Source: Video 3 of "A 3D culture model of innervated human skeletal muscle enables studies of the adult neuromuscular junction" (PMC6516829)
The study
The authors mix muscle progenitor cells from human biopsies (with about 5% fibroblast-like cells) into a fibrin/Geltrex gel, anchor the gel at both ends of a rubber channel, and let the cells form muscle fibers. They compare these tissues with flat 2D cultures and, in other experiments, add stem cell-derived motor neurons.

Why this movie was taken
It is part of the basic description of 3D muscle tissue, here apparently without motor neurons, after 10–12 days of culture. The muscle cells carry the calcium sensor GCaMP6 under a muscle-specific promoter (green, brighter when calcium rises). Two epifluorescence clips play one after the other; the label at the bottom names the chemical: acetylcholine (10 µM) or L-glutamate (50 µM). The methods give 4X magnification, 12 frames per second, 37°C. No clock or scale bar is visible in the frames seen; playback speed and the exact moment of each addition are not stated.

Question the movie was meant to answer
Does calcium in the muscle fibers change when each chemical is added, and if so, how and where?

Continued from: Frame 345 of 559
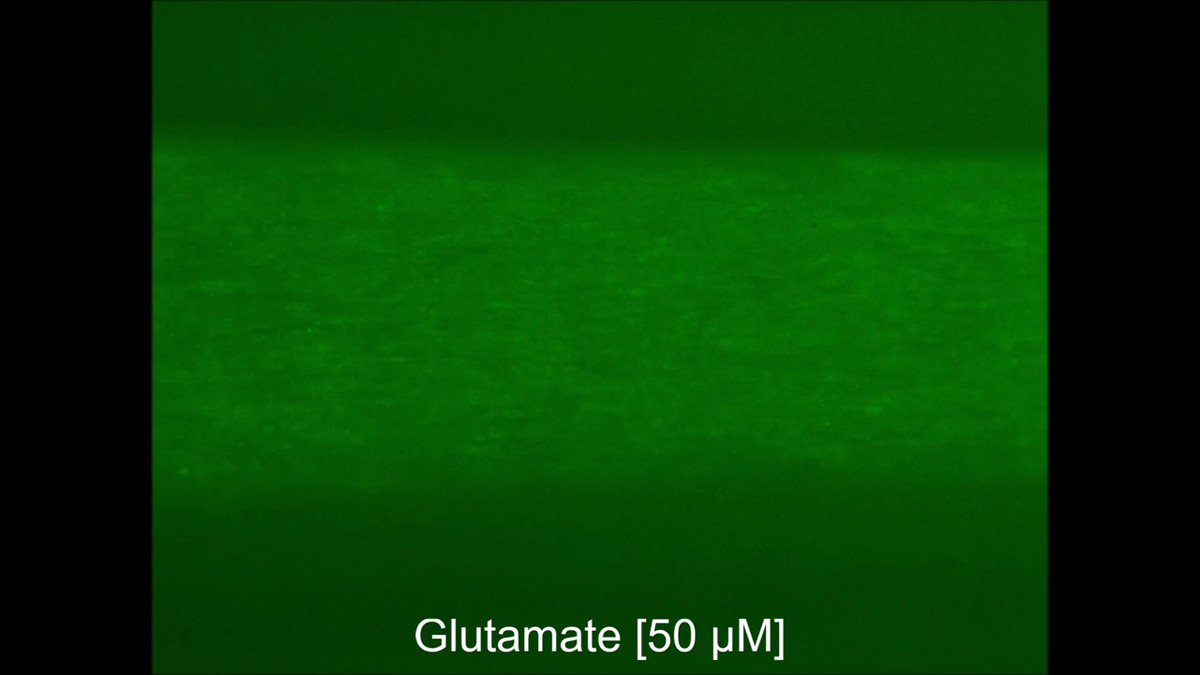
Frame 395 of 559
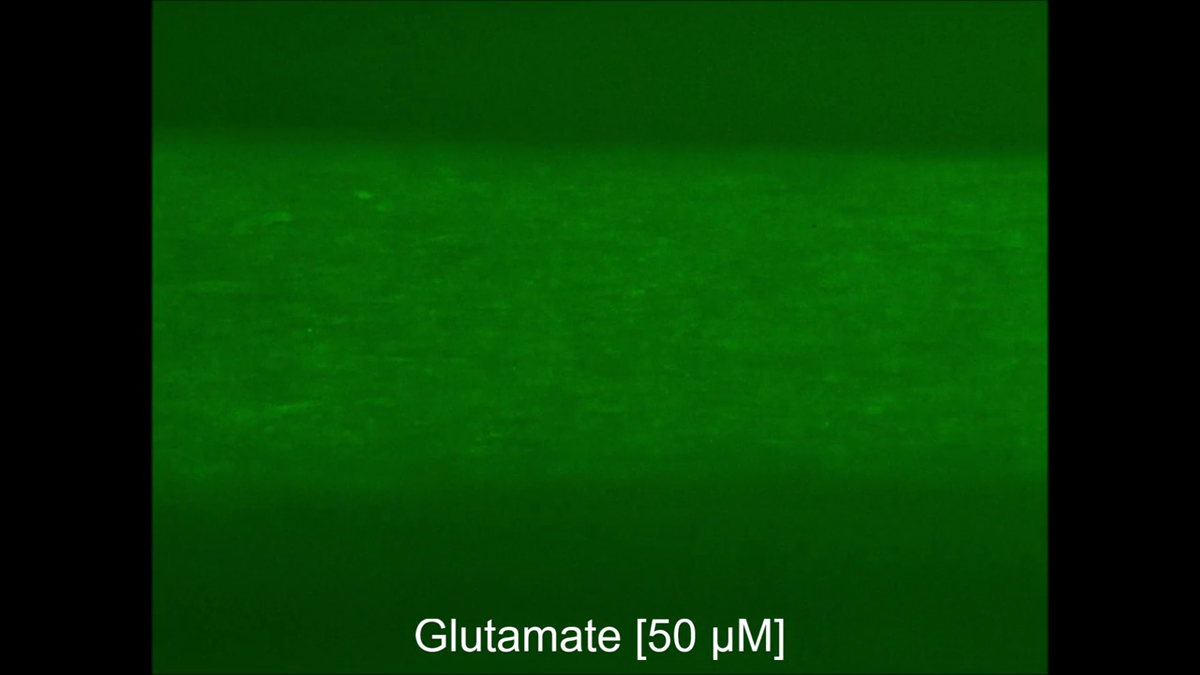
A few single cells now raise their calcium, but the tissue as a whole does not respond. Toward one end of the view, two short, elongated cells or fiber segments brighten almost together, one near a margin and the other deeper in the band. A compact cell beside the first follows about 12 frames later. GCaMP6 rises quickly in each and is already fading in the elongated pair, so these are transients that SERCA can clear, unlike the sustained acetylcholine response. The small cycling cell near the opposite margin goes dark and lights again about 36 frames after its previous pulse, close to the spacing before, which points to repeated spontaneous release.

No neighbour is recruited, as expected for separate membranes. The clustering at one end leaves room for glutamate arriving there, or for fluid disturbance, to have triggered a few cells, but chance spontaneous activity fits as well. The surrounding fibers keep their dim baseline, and a fixed bright speck stays in place, so there is no sign of shortening.

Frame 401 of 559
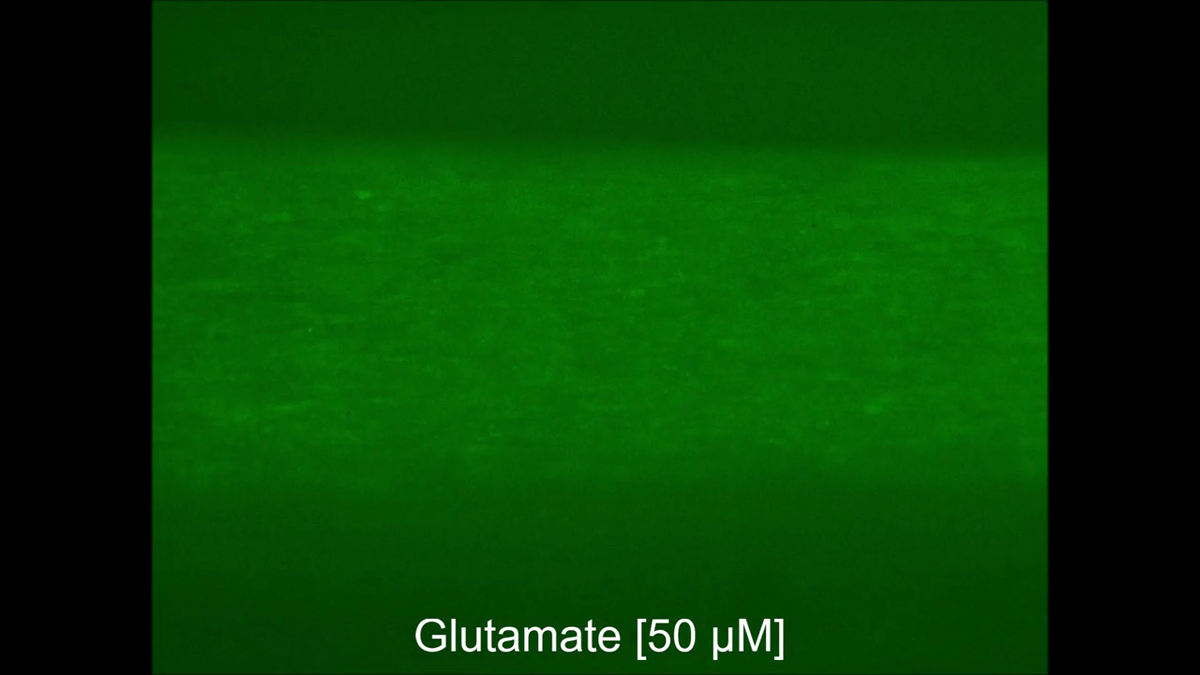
The fibers still do not respond to glutamate as a tissue: no group raises its calcium, and no wave or margin-first surge appears. The few active cells are instead winding down. GCaMP6 falls further in the elongated cell near one margin and slightly in the one deeper in the band, as expected if SERCA is refilling their stores, while the compact cell stays bright. None has recruited a neighbour, so these remain isolated events.

Midway through the interval, fine fiber detail softens across the whole band and then returns, while bright landmarks keep their places. This is more likely a brief focus or image-quality change than a contraction, and fluid entering the bath could have caused it. A faint overall brightening also reaches the cell-free surroundings, so it is probably stray light rather than fiber calcium. If this does mark glutamate's arrival, the next frames are the critical test; the interval is too short to show a delayed response.

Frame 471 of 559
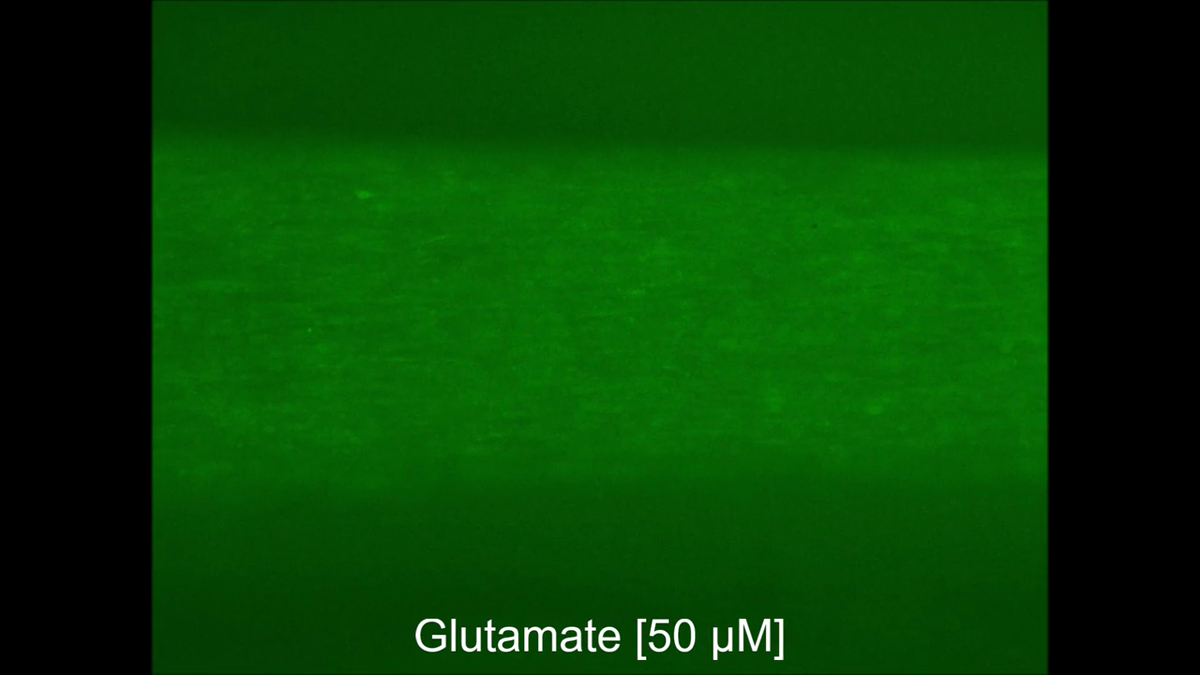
The fibers remain at rest as a tissue, while a few cells keep cycling their calcium. The compact cell near one margin loses its GCaMP6 signal early in the interval, stays dark through the middle, then flares again in the same place, nearly 70 frames after its first flare, and begins to fade. The small cell near the opposite margin pulses twice more, still about 36 frames apart and out of step with the first; its rhythm did not change across the brief focus and brightness shift. Each probably releases calcium from its store, clears it through SERCA and export across the membrane, and releases again. The steady repetition favors intrinsic activity over a single disturbance, although glutamate could still influence a few cells.

Deeper in the band near the same end, one thin fiber stretch also raises its calcium at about frame 431 and decays over the next 30 frames. The elongated cells have returned close to baseline, and no neighbour is recruited. About 70 frames have now passed since the focus shift without a surge, longer than acetylcholine needed to light most of its tissue. If glutamate has arrived, the fibers probably lack an effective way to convert it into depolarization. Fixed landmarks hold their places, so no contraction is evident.

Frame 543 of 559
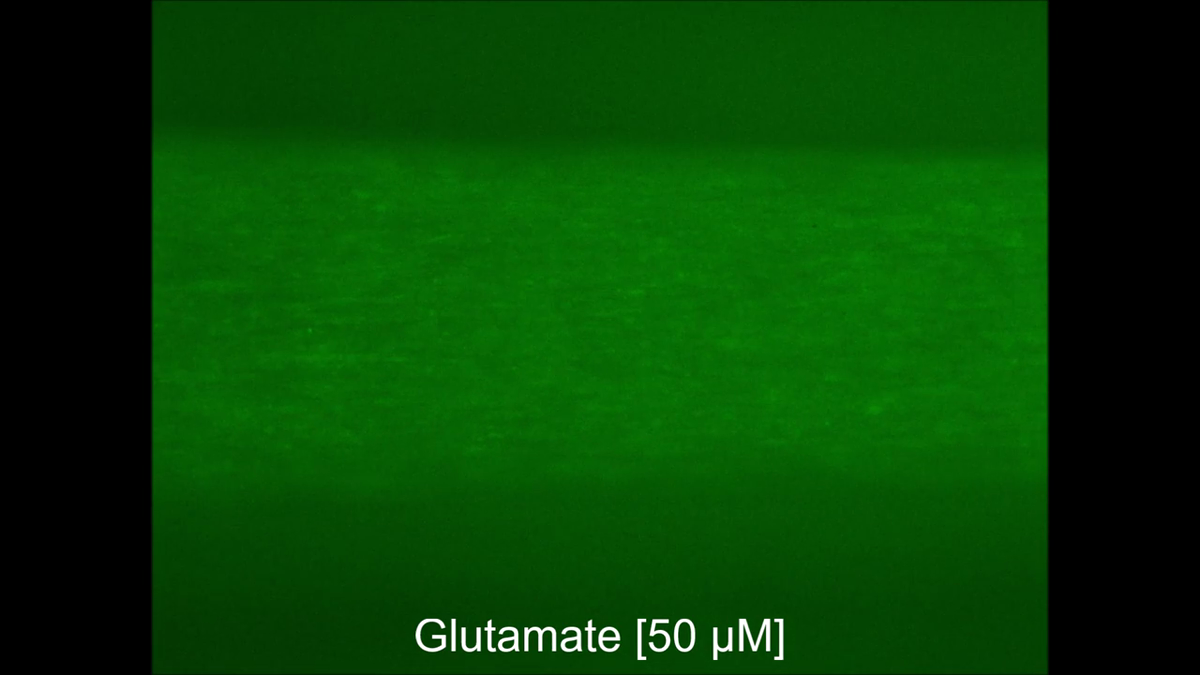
The fibers still show no tissue-wide response to glutamate, and the compact cell near one margin goes through another full calcium cycle. Its GCaMP6 signal fades, stays low, flares again about 55 frames after the last flare began, then sinks back toward baseline. The small cell near the opposite margin keeps pulsing at its shorter spacing, about 30 to 36 frames. These returns strengthen the case for intrinsic loops of store release, clearance and refilling, with no neighbour recruited.

Fiber stretches are active too. The thin stretch that fired in the previous interval brightens a second time, more weakly, from about frame 525. In the last frames a long, straight stretch of another fiber deeper in the band starts to brighten along its whole visible length, while a fixed speck beside it does not, so its own calcium is probably rising. Fixed landmarks hold their places, so there is no detectable contraction.

Glutamate's lack of effect supports a specific acetylcholine action, and weakens fluid disturbance as the cause of the first surge, if both were added similarly. However, this tissue is not shown receiving acetylcholine, so its ability to respond is assumed.

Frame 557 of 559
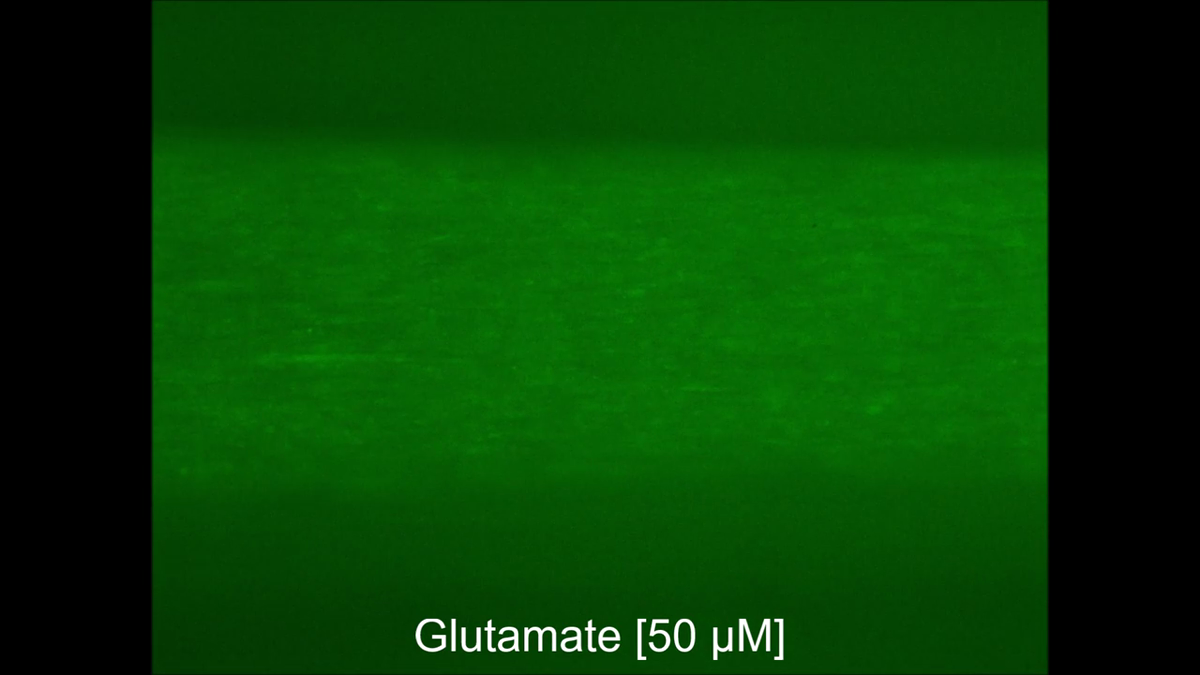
One muscle fiber in the band raises its calcium on its own, while the rest of the tissue stays at rest. GCaMP6 brightens quickly along a long, thin stretch of this fiber, about a fifth of the field's length, peaks within some 7 frames of its start, holds for several more, then eases slightly in part of the stretch. A fixed speck beside it does not brighten, so the rise is not a focus change. The stretch lights up nearly together, which fits a spontaneous action potential or fast-spreading store release in a fused fiber; slow SERCA clearance would explain the lingering signal.

The small cell near one margin pulses again at about frame 548, another turn of its regular cycle, while the compact cell near the other margin finishes fading. Neighbouring fibers are not recruited, and the speck stays put, so no contraction is detectable. Glutamate could have triggered this one fiber, but as the clip nears its end the tissue has shown nothing like the collective, sustained acetylcholine response.

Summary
Bath acetylcholine can open nicotinic receptors on aligned human muscle fibers; depolarization would then release calcium from the sarcoplasmic reticulum. Times are frame numbers, because playback speed is unstated.

The fibers begin at rest (frame 1). Calcium starts to rise at one margin at frame 31, at the other by 33, and by 59 nearly tissue-wide. It crests near 88 at the margins and near 100 in the middle, then declines slowly, with roughly four-fifths or more of the rise left at 271, probably because release or entry continues against SERCA uptake. From about 47 to 149 the tissue shortens by roughly 4% in view and thickens by 2 to 3%, a true contraction; after that it mainly slides as a unit. It does not spring back before the clip ends.

The glutamate clip (272–559) shows a different tissue or region at rest. Only scattered cells and single fiber stretches raise their calcium. No collective surge or contraction is detectable, consistent with fibers lacking an effective glutamate-driven route to depolarization.

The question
Yes for acetylcholine: calcium rises strongly in fibers across the band, starting at the margins, and stays high (compare frames 1, 31, 37, 59, 100 and 271). For glutamate, no tissue-wide change appears (272–559); isolated events in a few cells (throughout) and single fibers (431, 525, 542 onward) look spontaneous, though glutamate cannot be excluded as a trigger for some.

The movie answers clearly that the two clips differ, but only partly that glutamate is ineffective. The moment of addition is unseen; a small focus and brightness shift at 398 may mark it. This tissue is not shown responding to acetylcholine, each condition has one clip, display scaling differs, and this movie has no vehicle control. In the study's Video 6, tissue with motor neurons shows no surge with saline, lights many fibers with glutamate, and responds far more strongly to acetylcholine. Nicotinic receptors are not tested here, but tubocurarine reduced the acetylcholine response in similar human muscle bundles [PMC4337710].

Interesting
1. Calcium stays high long after its crest. Fibers may remain partly depolarized while receptors desensitize only slowly, as could happen if little acetylcholinesterase clears the drug. In the study's Video 10, a similar muscle-only tissue loses most of its rise before its clip ends, so this recording may simply stop too early. The persistence is clear; its cause is uncertain. Wash acetylcholine out, or inhibit the esterase, while recording membrane voltage.

2. The tissue keeps its shortened length while calcium slowly falls. Myosin is probably still pulling: in Video 10 the tissue lengthens again as calcium drops further. A lasting stretch of the gel or a shifted anchor could explain the later sliding. I am confident of the shortening, less of what holds it. Measure force with calcium, with and without a myosin inhibitor, and with vehicle alone.

3. In the glutamate clip a small cell near one margin pulses about every 35 frames from start to end, without changing rhythm at 398 or recruiting neighbours, and a compact cell near the other margin flares three times, about 70 and 55 frames apart. They may be unfused muscle cells with intrinsic store cycling. The repetition is convincing; their identity is a guess. Record before glutamate, block ryanodine or IP3 receptors, then stain those cells for myogenin and myosin heavy chain.

